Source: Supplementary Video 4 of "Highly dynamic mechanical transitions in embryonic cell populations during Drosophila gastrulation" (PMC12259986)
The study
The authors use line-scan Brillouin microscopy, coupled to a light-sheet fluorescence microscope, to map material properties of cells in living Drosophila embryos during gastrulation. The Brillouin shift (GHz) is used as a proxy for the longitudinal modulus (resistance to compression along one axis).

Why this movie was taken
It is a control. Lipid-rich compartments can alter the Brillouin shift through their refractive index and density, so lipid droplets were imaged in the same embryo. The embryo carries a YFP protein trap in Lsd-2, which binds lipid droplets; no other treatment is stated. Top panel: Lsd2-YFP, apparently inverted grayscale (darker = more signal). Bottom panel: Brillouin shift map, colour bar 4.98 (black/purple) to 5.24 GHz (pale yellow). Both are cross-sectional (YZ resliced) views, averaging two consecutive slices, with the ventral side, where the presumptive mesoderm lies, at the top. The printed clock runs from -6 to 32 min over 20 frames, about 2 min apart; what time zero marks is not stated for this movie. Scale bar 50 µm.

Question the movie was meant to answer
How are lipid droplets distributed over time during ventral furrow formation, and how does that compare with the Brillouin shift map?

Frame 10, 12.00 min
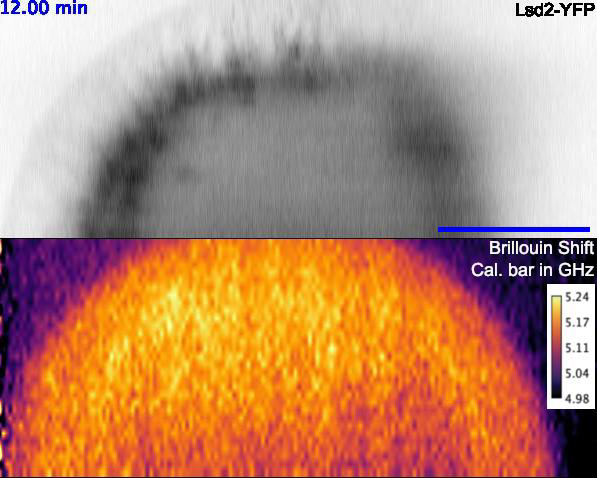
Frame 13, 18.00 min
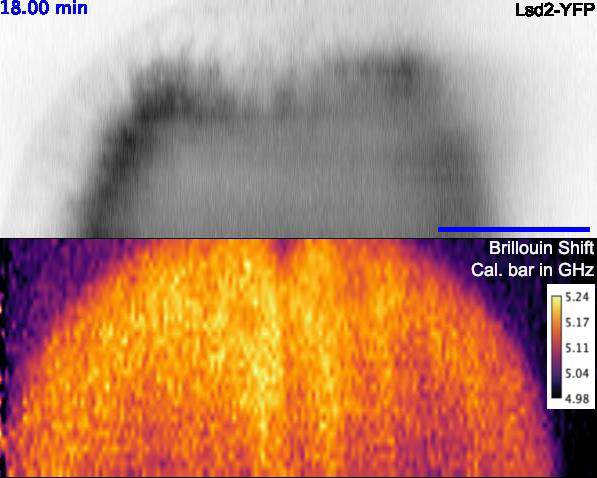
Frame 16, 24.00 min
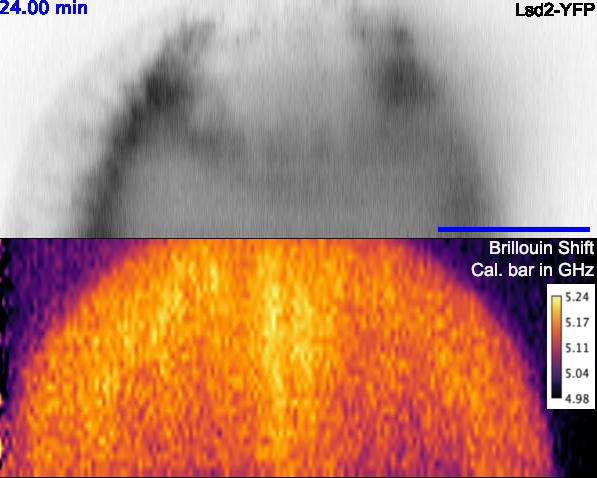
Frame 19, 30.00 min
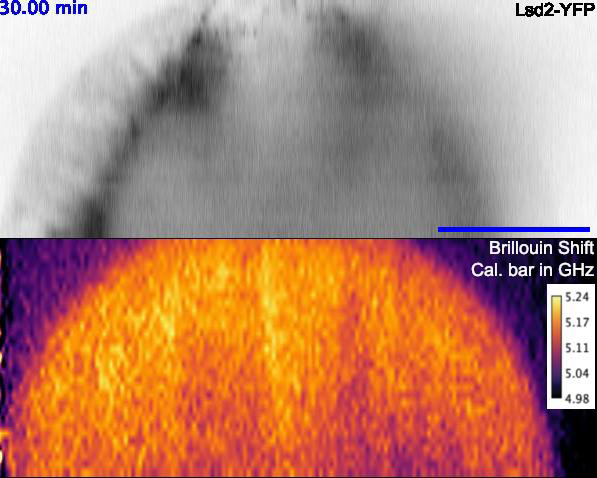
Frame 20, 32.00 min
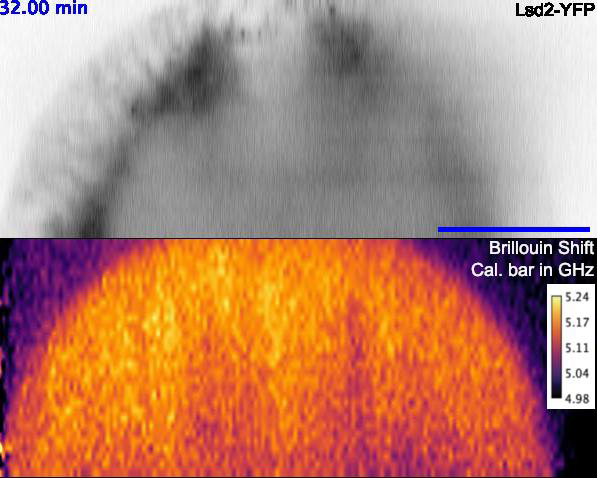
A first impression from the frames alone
The mesoderm goes inside nearly droplet-free, above a thin continuous Lsd-2 sheet. Seen: the midline droplet layer thins into a faint sheet that bows toward the yolk and stays traceable until about 28 min. The tissue above it is paler than both the yolk and the shoulders, while Lsd-2 becomes dense on each side. Established: droplets move on microtubules, and yolk lies beneath the basal surface. Inference: mesoderm cells may hold their droplets at their basal ends as they shorten. They may instead leave droplets in the yolk-side cytoplasm, or start with fewer than the ectoderm does. Either way, germ layers could inherit unequal lipid stores through the mechanics of folding, which the background does not mention.

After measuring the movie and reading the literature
Folding mesoderm carries its droplet layer inward
In one fly embryo, the layer of lipid droplets at the inner edge of the ventral tissue thins to a faint line and sinks as the tissue folds inward, but the movie cannot tell whether the cells lose droplets or end up with fewer than their neighbours.

Unequal inheritance of lipid droplets by the germ layers is not tested by this movie. It shows one embryo, without membranes, a lipid dye or per-cell counts, and no other listed movie is described as carrying Lsd-2.

What is seen is largely what the first reader described. A dark Lsd-2 layer lines the inner margin of the ventral epithelium. At the midline it stays near 28 µm until 12 min, then sinks to 64 µm by 28 min while its contrast over yolk drops from 72 to 12. It is found in 7 or 8 of 8 bins across the fold in frames 13-18 and in 4 of 8 in frames 19-20, against 2 of 80 bins in plain yolk; frame 16 has a jump in depth. The tissue above is paler than yolk in 8 of 8 frames, and simple depth loss cannot explain this because the yolk lies deeper. But it is more than twice as bright as ectoderm apical cytoplasm, so 'nearly droplet-free' is too strong unless haze supplies that grey.

The likely reading is ordinary. Mesoderm cells keep droplets at their basal ends, and folding carries this layer inward beneath droplet-poor cytoplasm. Membrane movies of other embryos show the basal edge bowing into the yolk in this way, and the source paper reports basal droplets before folding. That the sheet lies inside the cells and thins because they widen is inference: my basal-arc measurement did not show widening. The shoulders, converging from 85 to 52 µm, fit flanking cells bringing their own droplets.

Some measurements go against a purely mechanical reading. Before the layer sinks, the midline column loses 14.8% (range 9-21% over 27 settings), while five flanking sectors have medians between -1.7 and +2.2%. The Brillouin notch appears only about six minutes later, although cells may already be changing shape. A rough sum over the presumed mesoderm is below its starting value at frame 10 in 36 of 36 settings and above it at frame 17 in 34 of 36; such a gain points to haze or a wrong outline, so it shows neither loss nor conservation.

Supplementary Fig. 1d already shows the pale fold, shoulders and faint layer; main Fig. 1 has no Lsd-2. The nearest known work, PMC10449164, establishes unequal allocation between epithelium and yolk cell, and PMC2582182 describes stage-dependent droplet transport. What remains new is a small pre-fold midline decline in one embryo, of unknown cause.

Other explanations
1. Real loss of mesodermal droplets or of Lsd-2 from droplets: about 15%. For: midline-only decline before the ridge sinks, one embryo. Against: no clear rise in yolk-core grey (129-134 in frames 1-9, 119-132 in frames 10-20), though a small gain would be diluted in the yolk and missed.
2. Optics: scattering, blur and haze at 50-65 µm make the layer faint: about 20% as main cause, likely a contributor. For: right side blurred throughout, ridge fades with depth. Against: pale tissue is nearer the surface than brighter yolk in 8 of 8 frames and flanked by bright shoulders at similar depth, so plain depth loss does not make the pale region.
3. The sheet is the yolk cell's own cortical cytoplasm: about 10%. No membrane marker here; not excluded.
4. Mesoderm starts with fewer droplets: not testable. At frame 1 the midline peak (74) lies between left (59-106) and right (34-47) flanks, so the left-right gradient hides any difference.
5. Bleaching or display scaling common to the field: does not explain the midline decline, since flank columns are near constant.
6. Early apical constriction and lengthening before the visible notch could cause the pre-fold decline; not excluded.

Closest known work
Nearest: PMC10449164 (opened by keyword). Droplets are unequally allocated between peripheral epithelium (estimated 80%) and yolk cell, with a large pool basal to stage 5 nuclei. Same idea of lineage allocation; differs in comparing epithelium with yolk. A search for 'mesoderm' returned no germ-layer passage. 
PMC12259986 (source, opened): same experiment and basal layer; no allocation claim. 
PMC2582182 (opened by keyword): net basal droplet transport in early cycle 14, net apical in later cycle 14 and gastrulation; no germ-layer comparison in passages read. 
PMC6089599 (opened by keyword): droplets accumulate near the central yolk early in cycle 14. 
PMC2758545 (opened by keyword): nothing relevant returned. 
The EM and Raman loss papers cited by the source were not opened. 
What is left as new: only the pre-fold midline decline, in one embryo, cause unknown.

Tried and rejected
Summed mesoderm signal: my first draft used it as evidence against loss; varying outline, background and margin gave 0.83-3.09 at frame 17, so it is withdrawn as support. Signal above yolk by sector fell 77% at the midline by frame 10, exaggerated by thresholding; the threshold-free column gives 9-21%. Step-plus-Gaussian fits hit bounds and gave an outlier at frame 11. Basal-arc measurement from Video 3 mixed lateral walls with basal edge. H2Av as a second droplet marker was confounded by nuclei. First script failed on an import.

